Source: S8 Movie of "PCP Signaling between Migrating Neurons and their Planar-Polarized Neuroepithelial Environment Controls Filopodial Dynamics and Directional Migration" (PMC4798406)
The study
The authors examine how planar cell polarity (PCP) signalling acts in facial branchiomotor neurons (FBMNs), which normally migrate posteriorly through the zebrafish hindbrain from rhombomere 4 to rhombomere 6. They transplant cells between embryos so that neurons and their surroundings differ in genotype, then film the neurons' protrusions in living embryos.

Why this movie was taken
It is one of a set of donor/host combinations. Here wild-type donor FBMNs sit in a host embryo mutant for fzd3a, which encodes the PCP membrane protein Frizzled3a. The single grey channel is membrane-localised teal fluorescent protein, Tg(isl1:mTFP), carried by the donor-derived FBMNs; host cells are not visible. Spinning-disc confocal z-stacks (1 µm steps) were taken every 30 s at about 24–30 hours post-fertilization; 29 frames span about 14 min. No clock or scale bar is printed, and the orientation of this file is not stated.

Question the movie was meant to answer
How do the filopodia of wild-type FBMNs behave over time (how long they last, how long they grow) when the surrounding tissue lacks Fzd3a?

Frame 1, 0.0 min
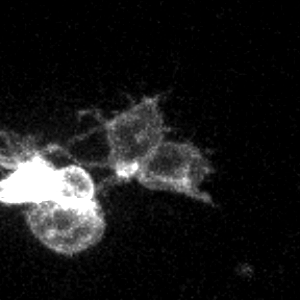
The donor neurons are exploring their surroundings: two adjoining FBMNs extend filopodia while their cell bodies touch. FBMNs are born in rhombomere 4 and normally migrate posteriorly to rhombomere 6, using actin-based protrusions to sample neighbouring neuroepithelial cells, matrix and one another. Other work finds that PCP components act both inside FBMNs and in their surroundings (PMC5055392); for Fzd3a itself, genetic mosaics pointed to the surroundings (PMC8265374). Here the neurons keep Fzd3a while the unseen host tissue lacks it, so the movie tests whether Fzd3a outside the neuron affects how long filopodia last and how far they grow.

Membrane mTFP outlines each soma around a darker interior, probably the nucleus. The upper neuron of the pair bears short spikes on its free side and longer, thin processes reaching toward the neighbouring cluster. Its partner extends a broad, tapering protrusion away from that cluster. Protrusions thus point in several directions, and without a stated orientation none can be called posterior. The intense patch where the pair meet may be overlapping or folded membrane, or an internal mTFP pool. In the cluster, a large rounded cell shows few filopodia, but saturated signal from its neighbours could hide some. One frame cannot tell growing filopodia from retracting ones.

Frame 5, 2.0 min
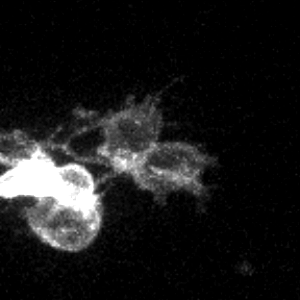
The neurons rebuild their protrusions within minutes while their cell bodies barely shift. That does not rule out migration, because FBMNs in rhombomere 4 of wild-type embryos advance only about 0.11 µm per minute (PMC2857861); what these two minutes show is probing. Individual filopodia differ in fate. On the upper neuron, a spike on the free side lengthens into a long, thin filopodium, while a lateral one grows within the first half minute, holds briefly, then fades by 1.5 min, through retraction or loss of detectable signal.

The partner's tapering protrusion first carries a fine filopodium at its tip. By 1.5 min that extension is no longer visible and the protrusion has become blunter; by 2.0 min short projections emerge along the same edge. Local actin polymerisation probably drives the growth, with disassembly and retrograde flow withdrawing unsupported processes.

Links toward the cluster persist, perhaps stabilised by adhesion. Filopodia therefore still form and grow in tissue lacking Fzd3a, but whether their lifetimes are altered requires comparison with wild-type hosts.

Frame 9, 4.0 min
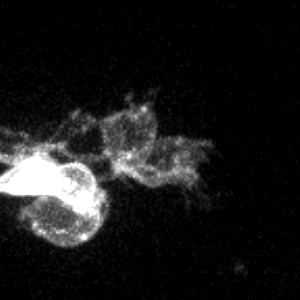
The neurons are turning over individual filopodia while their cell bodies stay largely in place. The upper neuron's long free-side filopodium persists through 3.0 min, then shortens and fades, leaving only short spikes by 4.0 min. Its growth, brief hold and loss thus span a few minutes, although a tip leaving the imaged volume would look similar. A faint lateral filopodium reaches out again at 2.5 min from the side where one had faded, and is lost by 3.5 min, so one site can probe repeatedly. Actin disassembly and retrograde flow probably outpace tip assembly when a filopodium finds no stable anchorage.

Meanwhile, the partner's lower-side projection lies progressively nearer its free end from 2.5 to 4.0 min and joins a fine, splayed tuft at that corner, while another corner keeps short filopodia. The projection may slide along the edge, or successive ones may form closer to the corner; either way, protrusive activity becomes focused there.

The large rounded cell is more active than first noted: a thin filopodium appears on its side away from the pair at 2.5–3.0 min and is gone by 3.5 min, then a faint membrane fringe spreads on its opposite side. Links between the pair and the cluster persist but become less distinct, so they are being remodelled too.

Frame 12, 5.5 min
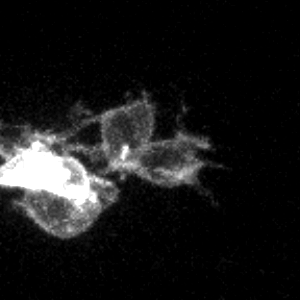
The large rounded cell is probably spreading membrane toward the pair: the fringe noted at 4.0 min widens through 4.5 and 5.0 min along its flank, while the cell body is still rounded. This gradual spread suggests actin-driven, lamellipodium-like growth rather than a rapid pressure-driven bleb, although saturated membrane beside it leaves the fringe's parent cell uncertain.

The partner's splayed tuft is still a mesh of fine threads at 4.5 min but thins to one slender process by 5.0 min, so many filopodia give way to a few. At its other free corner, membrane signal concentrates at 5.0 min without a long filopodium forming. The upper neuron keeps only short spikes on its free side.

A compact mTFP signal near the pair's contact brightens from 4.5 to 5.0 min, perhaps folded or internalised membrane. The links to the cluster persist, with a loose loop still attached to the upper one.

The image at 5.5 min is an exact copy of one from another point in the series, so it says nothing about this moment, and no filopodial growth or loss is read from it.

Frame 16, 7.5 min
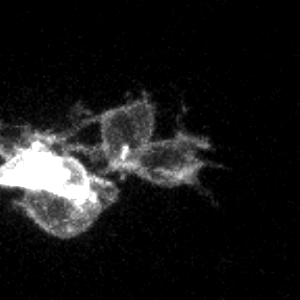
The partner launches a new filopodium and keeps remodelling others, so its front looks more durable than any single filopodium. From the middle of the free end, where none stood at 5.0 min, a filopodium projects by 6.0 min and is longer, with a beaded tip, at 6.5–7.0 min; it remains thin and extended at 7.5 min. The faint lower filopodium, left as the tuft thinned, stays detectable throughout. At the upper corner a process rises, leans across until it nears the upper neuron's free corner at 7.0 min, then stands upright by 7.5 min. This may be a brief touch between the two neurons, though depth overlap could look similar. Splayed tips form beside it. Such turnover fits actin assembly held at the front by persistent cortical polarity, though this is inferred.

The upper neuron's pointed free corner at 6.0–6.5 min flattens by 7.0 min, leaving short spikes. On the cluster, the fringe has become an angular lobe by 6.0 min as the large cell loses its round outline, and the lobe then advances only slightly. The contact-site mTFP changes between compact and elongated from frame to frame, so no one shape is stable.

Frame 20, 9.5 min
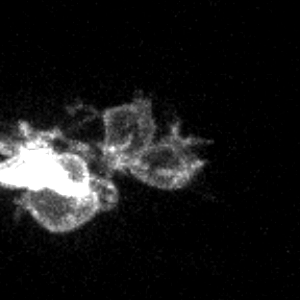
The partner neuron is withdrawing much of its filopodial array, and its filopodia differ in lifetime. The one from the middle of its free end lasts through 8.5 min and is gone by 9.0 min, leaving a pointed corner; since it was first seen at 6.0 min, it lasted roughly 2.5–4 min. The lower one stays long through 9.0 min, perhaps held by adhesion. By 9.5 min only a faint distal trace remains, so it may have thinned or left the imaged volume rather than simply retracted toward its base. The upper process shortens into a thicker spike, while a neighbouring thin process still reaches outward.

The upper neuron makes much briefer probes: a thin filopodium seen only at 8.0 min, then a short lateral one from its free corner seen only at 8.5 min, each lasting under a minute. Its upper link to the cluster thins to a faint thread but can still be traced across the gap, so the connection is reduced rather than cut.

The cluster's lobe rounds up without advancing, perhaps pausing, while a blunt projection rises elsewhere on the cluster. The contact-site mTFP disperses after 8.5 min, consistent with unfolding or redistributing membrane.

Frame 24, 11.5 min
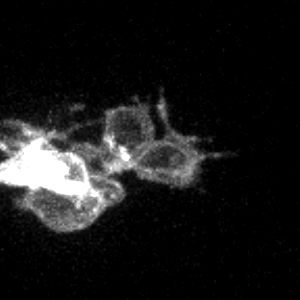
The partner neuron is rebuilding its protrusive front, so the withdrawal noted at 9.5 min was a lull in ongoing turnover. The thick upper spike lengthens from 10.0 min, leans toward the upper neuron, and becomes a long, beaded filopodium by 11.5 min. The corner left pointed after the middle filopodium disappeared launches another, abruptly between 10.5 and 11.0 min and then more slowly. The short interval suggests that actin-nucleating or bundling machinery stayed at that corner, though the movie does not show it. Meanwhile, the neighbouring outward process fades and the lower distal trace is nearly lost, so growth and loss coexist at one front.

The upper neuron keeps only short spikes. Its thin link to the cluster stays traceable, clear at 10.0 min, faintest at 10.5 min and clear again by 11.5 min, so it endures while free filopodia come and go, as an adhering process would. The cluster's lobe extends modestly, so its earlier halt was a pause, while the blunt projection swings into an arched process. Contact-site mTFP concentrates again, probably as membrane refolds or overlaps.

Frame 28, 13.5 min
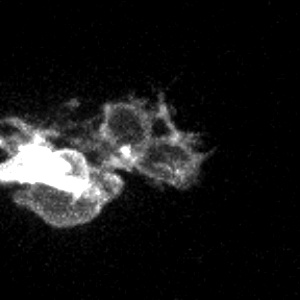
The partner neuron withdraws one filopodium while elaborating another, so neighbouring processes on one front again have different fates. The corner filopodium that appeared by 11.0 min shortens from 12.0 min, bends at its tip and is only a short, tilted spike by 13.0–13.5 min. Its long phase thus lasts under about 2 min, probably ending as retrograde flow and disassembly outpace tip assembly.

The upper filopodium outlasts it. It thickens, forks at its tip by 12.5 min, then broadens as faint threads appear beyond it. At 13.0 min signal begins to bridge toward the upper neuron, and by 13.5 min the bridge is stronger, enclosing a small gap between the two cells. Contact with this neighbour may be stabilising it, although overlap in depth could look similar.

The large rounded cell briefly extends a pointed protrusion away from the pair at 12.5 min, which then becomes blunter. The cluster's lobe changes shape without net advance. The upper neuron's link to the cluster finally loses its thread-like form, becoming diffuse from 12.5 min. The cell bodies creep only slightly, too little to tell migration from tissue movement.

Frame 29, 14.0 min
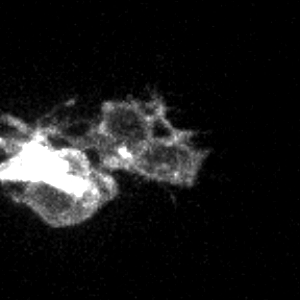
The partner neuron's upper filopodium is becoming part of its contact zone with the upper neuron. Its free distal stretch shortens, while membrane near its tip now meets the upper neuron at a second place, leaving a smaller gap beyond the first. The first gap's persistence favours real contact over chance overlap, though depth overlap remains possible. Adhesion probably holds the shaft while its unanchored tip retracts. Fine threads still project from the partner's free end, and a faint isolated one appears beneath it, its base unseen.

The faint signal near the upper neuron now joins a thin, straight process from the cluster, so part of the supposed link may be a cluster filopodium ending short of that neuron.

Since 0.0 min the cell bodies have moved slowly in broadly one direction but by unequal amounts, the large cluster cell about twice as far as the partner. Tissue movement or stage drift may account for the shared part; the rest could be slow migration or shape change. At the wild-type rhombomere 4 pace of about 0.11 µm per minute (PMC2857861), 14 min would give only about 1.5 µm, so this movie cannot judge migration. These wild-type neurons keep making and losing filopodia in Fzd3a-deficient tissue; whether lifetimes or growth are altered needs the wild-type-host comparison.

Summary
Wild-type FBMNs, which keep Fzd3a, probe Fzd3a-deficient tissue with protrusions that turn over within minutes. Local actin assembly probably extends filopodia, and disassembly and retrograde flow probably withdraw them. The upper neuron extends a long free-side filopodium that is lost by 4.0 min; later ones are each seen at a single time point (8.0 and 8.5 min). Its partner replaces a tapering protrusion (0.0 min) with a splayed tuft (4.0 min) and then a front of several distinct filopodia (6.0–8.5 min). It withdraws much of this by 9.5 min, then rebuilds two long filopodia by 11.5 min. One shortens to a spike by 13.0–13.5 min, while the other appears to join the upper neuron (13.0–14.0 min). The large rounded cluster cell becomes angular by 6.0 min as a lobe, possibly its own, spreads toward the pair and stays there. The upper neuron's thin link to the cluster persists through 11.5 min and becomes diffuse from 12.5 min. The cell bodies move slowly and unequally, without clear directed migration; 14 min is too short to judge it. The 5.5 min image duplicates 7.5 min and was discounted.

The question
This movie answers the question partly. In tissue lacking Fzd3a, wild-type FBMNs still form, extend and retract filopodia. Visible lifetimes range from under a minute (8.0 and 8.5 min), through about 2.5–4 min for the partner's middle filopodium (6.0–8.5 min), to at least 4 min for its lower one, seen from 5.0 to 9.0 min. Growth may be gradual or abrupt: the corner filopodium appears between 10.5 and 11.0 min, then lengthens more slowly. In the study's movie of a wild-type neuron in a wild-type host, filopodia also come and go within minutes, so turnover alone does not reveal an effect of host Fzd3a. That needs many filopodia measured in both hosts and a length scale. Depth loss and the duplicated frame also blur lifetimes.

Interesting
1. The partner's front outlasts its filopodia: a corner that lost one by 9.0 min launches another by 11.0 min. Actin-nucleating machinery may remain there. Confidence is moderate, because this is one cell. Imaging labelled F-actin and a formin or Ena/VASP protein would test whether they persist between launches.

2. The partner's upper filopodium outlasts its neighbour and seems to bridge to the upper neuron, enclosing gaps (13.0–14.0 min); an earlier upper process leaned toward the same neuron at 7.0 min. Neuron–neuron adhesion may stabilise the later one. Cadherin-2 is a candidate, since it is needed within FBMNs for their collective migration (PMC5055392). Confidence is low to moderate, since depth overlap is possible. Two-colour donor neurons and adhesion reporters could confirm contact; donor neurons with impaired Cadherin-2 would test its role.

3. Intense mTFP recurs near the pair's contact, sometimes compact or rod-like (0.0, 7.5, 11.5, 14.0 min), and disperses after 8.5 min. It could be folded contact membrane or internalised material. A similar patch persists in the wild-type-host movie where no labelled cell body touches that side, so contact between labelled neurons may not be required. Confidence is high that it recurs, low on its identity. Higher-resolution imaging with cadherin and endosome markers would distinguish these.

